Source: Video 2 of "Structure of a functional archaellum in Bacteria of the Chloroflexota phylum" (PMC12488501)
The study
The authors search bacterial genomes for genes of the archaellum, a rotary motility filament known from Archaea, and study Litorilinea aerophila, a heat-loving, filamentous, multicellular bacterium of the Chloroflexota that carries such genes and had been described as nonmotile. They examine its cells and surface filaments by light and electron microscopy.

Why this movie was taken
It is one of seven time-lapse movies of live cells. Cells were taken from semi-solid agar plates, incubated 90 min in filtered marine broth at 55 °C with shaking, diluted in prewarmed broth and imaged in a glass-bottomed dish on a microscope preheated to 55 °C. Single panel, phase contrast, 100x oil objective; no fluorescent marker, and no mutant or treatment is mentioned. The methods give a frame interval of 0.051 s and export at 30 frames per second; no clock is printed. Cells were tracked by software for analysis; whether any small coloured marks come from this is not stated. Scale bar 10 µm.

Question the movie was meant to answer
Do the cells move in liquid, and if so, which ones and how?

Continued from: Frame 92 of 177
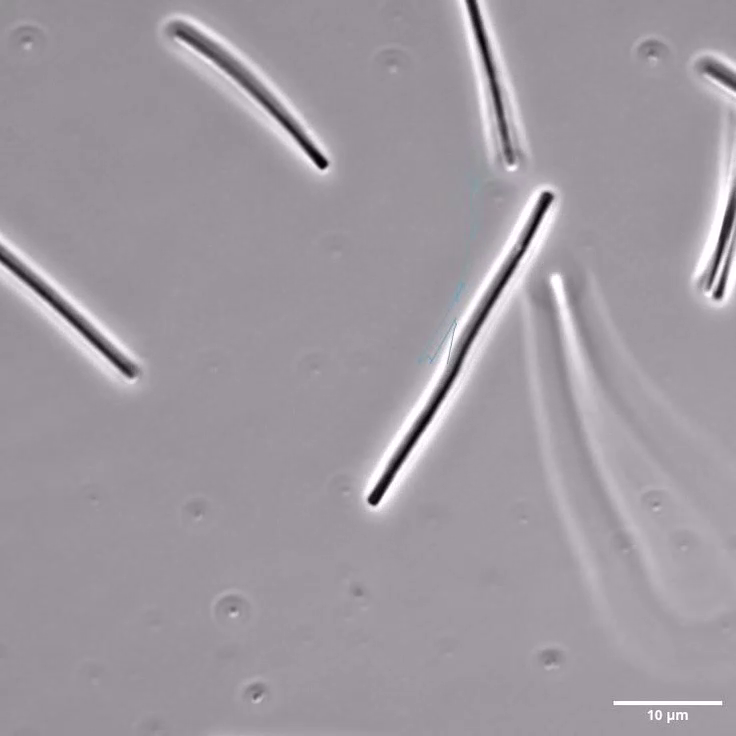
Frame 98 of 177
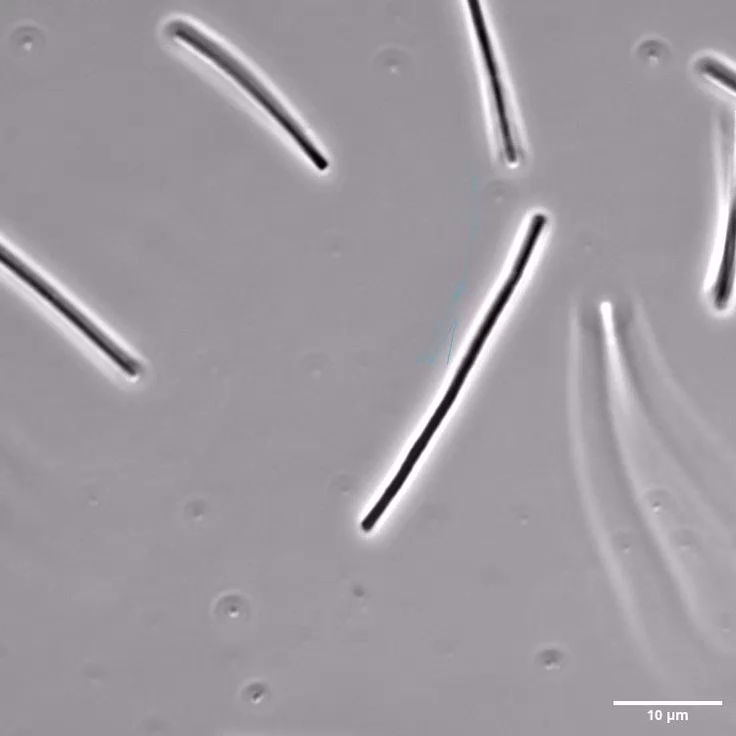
The central filament swims faster still, advancing about 2.2 µm lengthwise in 0.31 s (roughly 7 µm/s), but in steps: a steady gain, a near pause, then almost 1 µm in the last 0.05 s. Thrust or drag may vary with roll angle, though end blur limits step accuracy. The notch near its trailing end moves between the body and one flank, while the trailing segment tilts first one way and then the other. The outline passes through nearly nine-tenths of a cycle, about 2.9 turns per second, so the chain rolls no faster than before although it swims much faster.

The out-of-focus filament moves about 5 µm (17 µm/s), as much sideways as lengthwise, so thrust along its axis cannot explain all its motion; local flow is the likeliest addition. Very faint arcs entering from the side, far from focus, are probably another object deep in the liquid. The close pair's tips merge again, consistent with joint rotation. The neighbour's tip barely moves as the central filament leaves, and the curved filament stays fixed.

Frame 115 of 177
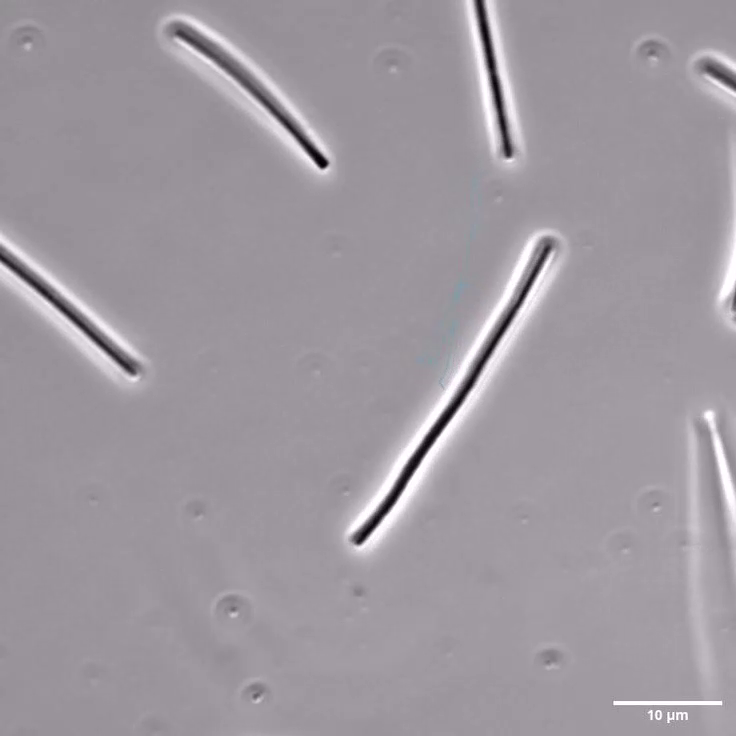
The central filament's swimming falters and recovers while its body tilts in depth and keeps rolling. It gains about 1 µm in 0.35 s, stalls for about 0.3 s with a possible slight slip, then gains about another 0.6 µm, so its net rate falls from roughly 7 to under 2 µm/s. Yet its outline passes through nearly three cycles in 0.87 s, about 3.3 turns per second, slightly faster than before. Its trailing half also stays blurred for about 0.4 s, longer than one turn, so the chain is probably pitching as well as rolling, and some thrust may be misdirected.

The neighbour's tip advances slightly, then withdraws over 1 µm as the gap widens to about 9 µm, favouring its own reversal over coupling. The out-of-focus filament covers 14 µm (16 µm/s), while the curved filament stays fixed. The faint arcs, from an object still farther from focus, sweep across the field in the same oblique direction at tens of micrometres per second. That two deep objects share one direction, and the deeper-lying one is faster, suggests flow that strengthens away from the glass.

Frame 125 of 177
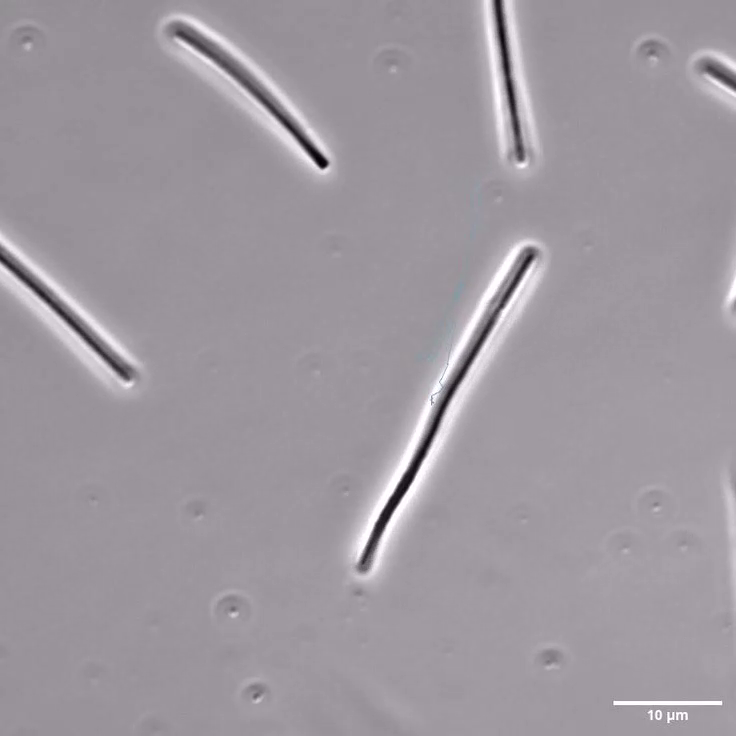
The central filament now gives the clearest evidence of continuous rolling. The notch near its trailing end passes from one flank to a spot within the body and on to the opposite flank, disappears as the body looks straight, then returns to the first flank after about 0.3 s and repeats as a spot. The trailing segment tilts with it each time. This ordered cycle fits a rigid bend turning in one direction at about 3 turns per second better than side-to-side flexing.

Travel again varies more than rotation: the filament gains about 1.5 µm in the first 0.25 s (6 µm/s), then nearly stalls while still rolling, its axis having swung about 4°. The neighbour shifts sideways by over 1 µm as its tip defocuses, the out-of-focus filament leaves the field at over 10 µm/s, the fainter arcs pass out on the same oblique course, and the curved filament stays fixed.

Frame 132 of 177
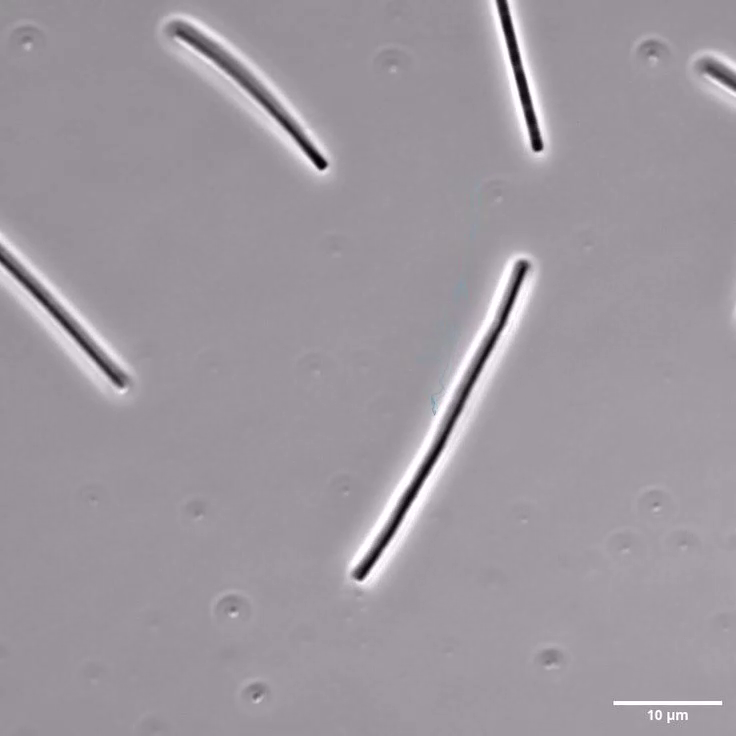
The central filament escapes its stall, and for the first time its rolling stops briefly. It gains almost nothing in the first 0.2 s while still rolling, its trailing segment tilting to one flank and then swinging across by over 1 µm. Then the body advances about 1 µm within roughly 0.1 s, and its bent outline stays almost the same for the rest of the interval, about 0.1 s. At nearly 3 turns per second it should have changed by a quarter to a third of a turn, so rotation has paused or even slipped back slightly. The stall began with rolling but no travel, whereas here the body has just moved on as rolling ends. The motors may have paused or begun to switch, or the body may briefly have caught on something; the frames cannot tell which.

The neighbour first barely moves, then pivots about 4–5°, its tip swinging roughly 1.5 µm sideways and withdrawing about 1 µm, mostly in the last 0.1 s. It also levels into focus, so part of the swing is probably its own rolling or tilting. The lower left filament's end shifts sideways by about 1 µm, while the curved one stays fixed.

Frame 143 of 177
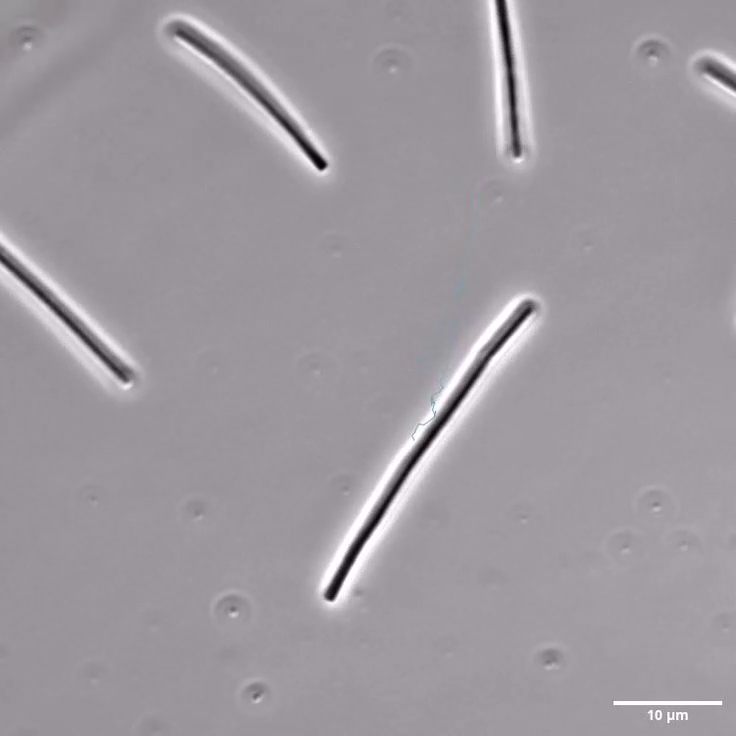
The central filament now couples rolling to steadier travel, advancing about 3 µm in 0.56 s (just over 5 µm/s), with only a brief pause about 0.25 s in. Three successive shapes recur in the same order, each after about 0.36 s: a steep trailing segment, a shallow S with the notch as a spot, then a tilted, blurred trailing end. This fits a rigid bent chain rolling at about 2.8 turns per second and gaining nearly 2 µm per turn. Because rolling during the stalls was about as fast, thrust or drag must vary, probably with motor coordination or body pitch. The chain also swings its axis about 7°.

The neighbour first withdraws by roughly half a micrometre, then advances about 1 µm while its body pivots about 8°. With a gap of 11–14 µm to the central filament, its reversal is probably self-driven. A very blurred streak appearing in the far corner is probably another filament passing at a different depth, while the curved filament remains fixed.

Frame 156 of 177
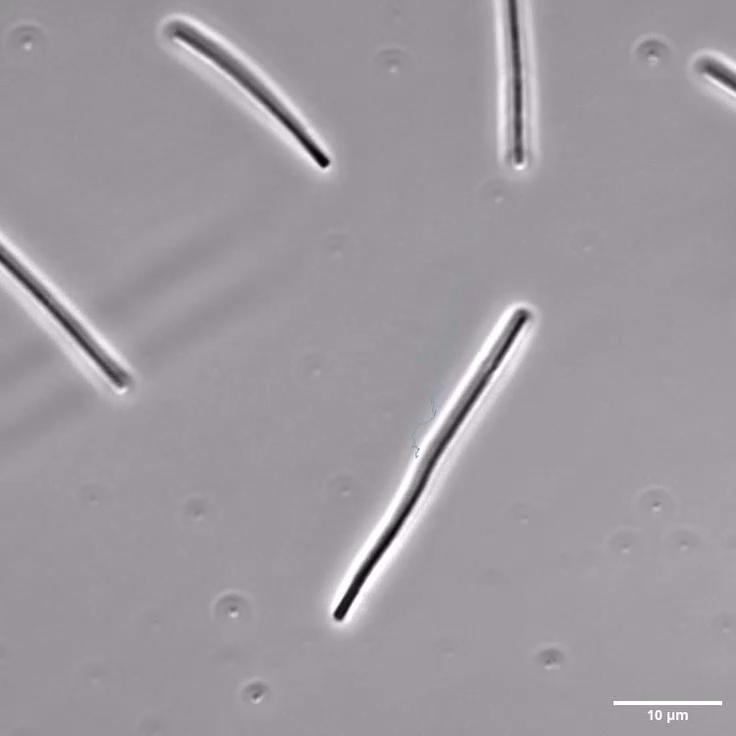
The central filament keeps rolling but stops progressing again, repeating the split between rotation and travel. It advances about 1 µm in the first 0.2 s, then stalls for nearly half a second with a slip of perhaps 0.3–0.5 µm, ending at about 1.6 µm/s overall. Meanwhile the tilted trailing segment and mid-body bend recur, giving about 2.6 turns per second, slowing briefly midway. Because rotation persists, opposing or misdirected thrust remains likelier than stopped motors.

The neighbour's tip advances about 0.6 µm while its body pivots 3–4°, also without contact.

The blurred streak, probably a filament far from focus, sweeps roughly 25 µm, mostly broadside to its length, at about 40 µm/s. Thrust along its axis cannot explain that, and its course resembles that of the earlier out-of-focus objects, so flow at its depth is the likeliest cause. The lower left filament's end shifts by less than 1 µm as the streak crosses it, perhaps from local liquid motion or its own rolling. The curved filament stays essentially fixed.

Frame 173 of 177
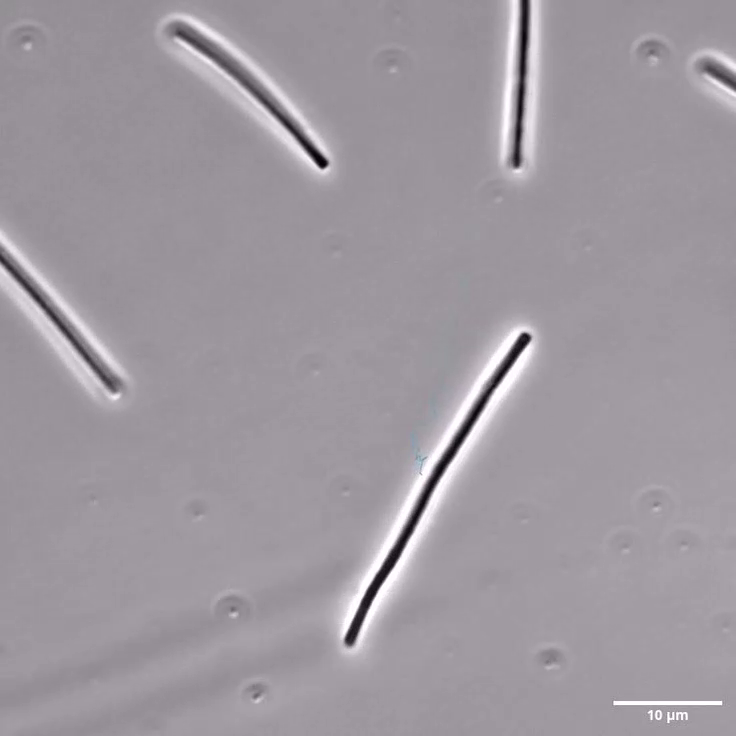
The central filament repeats the split between rotation and travel, then escapes its stall. For about 0.55 s it makes no net progress, slipping back about 0.3–0.5 µm, then both ends gain about 1.5 µm in the last 0.3 s, near its earlier 5 µm/s. Its trailing segment mostly alternates between steep and shallow tilts as before, but in the middle of the stall its outline is nearly frozen for about 0.15 s, as happened once before. Rolling therefore lapses briefly and then resumes in the same direction, while the body is still making no headway. It totals about two turns in 0.87 s. Motor torque therefore probably persists for most of the stall, but not all of it.

The neighbour withdraws up to 1 µm, returns, pivots about 7° and sharpens, as rolling or levelling of its body would explain. The lower left filament's end swings one way, then over 1 µm back.

The blurred streak sweeps about 30 µm more, still mostly broadside, so thrust along its axis cannot be the main cause. Flow at its depth is likelier and may add slightly to the others' late movements, although the curved filament stays fixed.

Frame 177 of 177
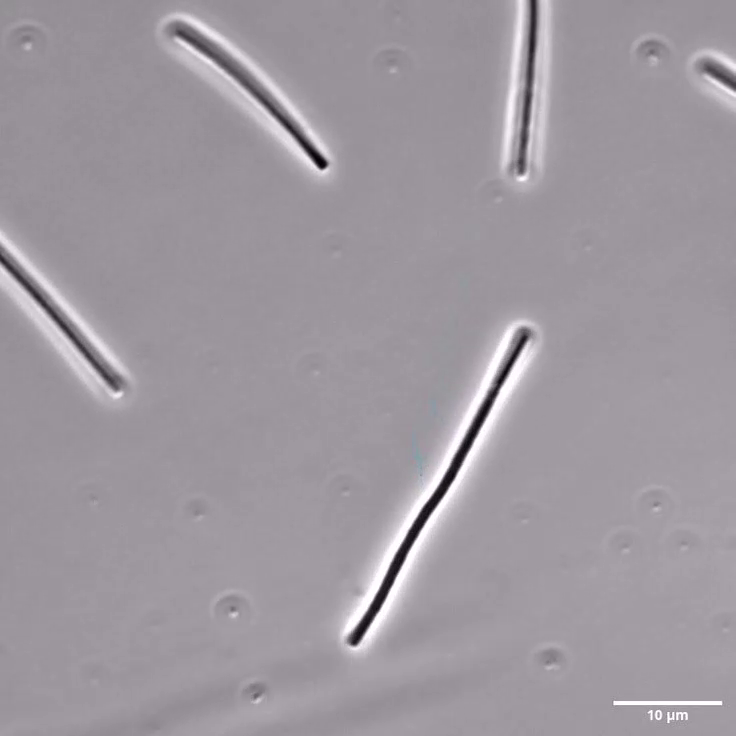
The central filament loses its net thrust again, so the recovery I described at frame 173 was brief, and its rolling also falters. Over 0.2 s neither end gains lengthwise, and the body slips back by 0.2–0.5 µm. Its trailing segment holds one tilt for about 0.1–0.15 s, then swings nearly 1 µm sideways as the notch passes from a bend at one flank to a spot within the body and a mid-body kink sharpens. This amounts to about 0.4 of a turn, slower on average than before because of the brief halt.

The neighbour advances about 0.8 µm, mostly in one step, while its tip loses focus, so it is probably tilting or rolling. The distant streak drifts several more micrometres broadside, again unlike axial swimming, while the curved filament stays fixed.

Overall, the movie shows a whole multicellular filament swimming intermittently in liquid while it rolls almost continuously in one direction. Rotating archaella would explain this, but phase contrast without a mutant cannot identify the motor.

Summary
*Litorilinea aerophila* cells live joined in filaments, and the central filament, about 33 µm long, behaves as one rigid, bent swimming unit. In Archaea, ATP-powered archaella push cells by rotating. Here a similar machine, too thin to see, would have to turn against the whole chain, which would roll the other way. Rolling is visible: the outline runs through one fixed series of shapes, always in the same order, about 24 times in 8.7 s, or 2.7 turns per second.

The filament advanced about 28 µm in 9 s, averaging 3 µm/s, without turning around. It stalled near 1.6–1.9, 3.6–3.9, 5.4–5.6, 6.2–6.4, 7.5–8.3 and after 8.8 s, and ran at 5–8 µm/s at its best, fastest near 4.5–4.9 s. Rolling was almost as fast in slow stretches as in fast ones (about 2.6 and 2.8 turns per second), so thrust probably failed while motor torque persisted. Rolling itself stopped only briefly, near 6.7, 8.2 and 8.9 s. The short filament slid and backed up within 0.5 s, then moved mostly sideways; it rocked without rolling right over. The neighbour pivoted and repeatedly reversed. The curved filament stayed fixed, probably stuck to the glass.

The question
Partly answered. At least the central filament moves actively in liquid, swimming lengthwise while rolling (frames 11–24, 83–98, 115–121, 132–143), and the short one reverses (frames 1–11). Brownian motion is far too weak for such steady, one-way rolling, and gentle flow should not produce it either.

Flow is probably present too. Objects away from focus move fastest, at 16–20 µm/s and then tens of µm/s, obliquely or broadside but all in a similar direction (frames 52–122, 143–177), as liquid moving faster away from the glass would carry them. The close pair drifts the same way at 2–3 µm/s. The central filament also slips sideways by about 1 µm/s; if flow causes all of this, its part along the axis would be only about 0.5 µm/s, so most of the lengthwise travel is its own. Rolling close to the glass could also cause the slip. Archaella are not visible and no mutant is compared, so this movie does not identify the motor.

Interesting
1. The central filament keeps rolling while it stalls (frames 64–78, 106–112, 143–160), and it moved on just as rolling paused (frames 129–133). Later electron tomography found archaella at cell poles, where filament ends lack the outer layers (PMC13319060). Motors at both ends could therefore add torque while their thrusts cancel, or body pitch may misdirect thrust. I am fairly sure of the pattern, unsure of the cause. Fluorescently labelled archaella, filmed fast alongside tracer beads, would show which ends turn and how much motion is flow.

2. Rolling a straight chain of this size in warm water at 2.7 turns per second should need roughly 1,000 pN nm. One archaellum of *Halobacterium salinarum* delivers about 160 pN nm (PMC6534597), so about half a dozen such motors would be needed, more if the bends and the nearby glass add drag. This is a rough estimate that assumes similar motors; counting archaella per end by electron microscopy would test it.

3. The notch sits at a recurring bend about 5–6 µm from the trailing tip. It may be a cell junction: irregularly spaced indentations, and breakage at irregular places, are known in this species (PMC13319060). The link to a bend is moderately sure; that filaments break here to release shorter swimmers is a guess. Membrane staining and longer movies would test it.

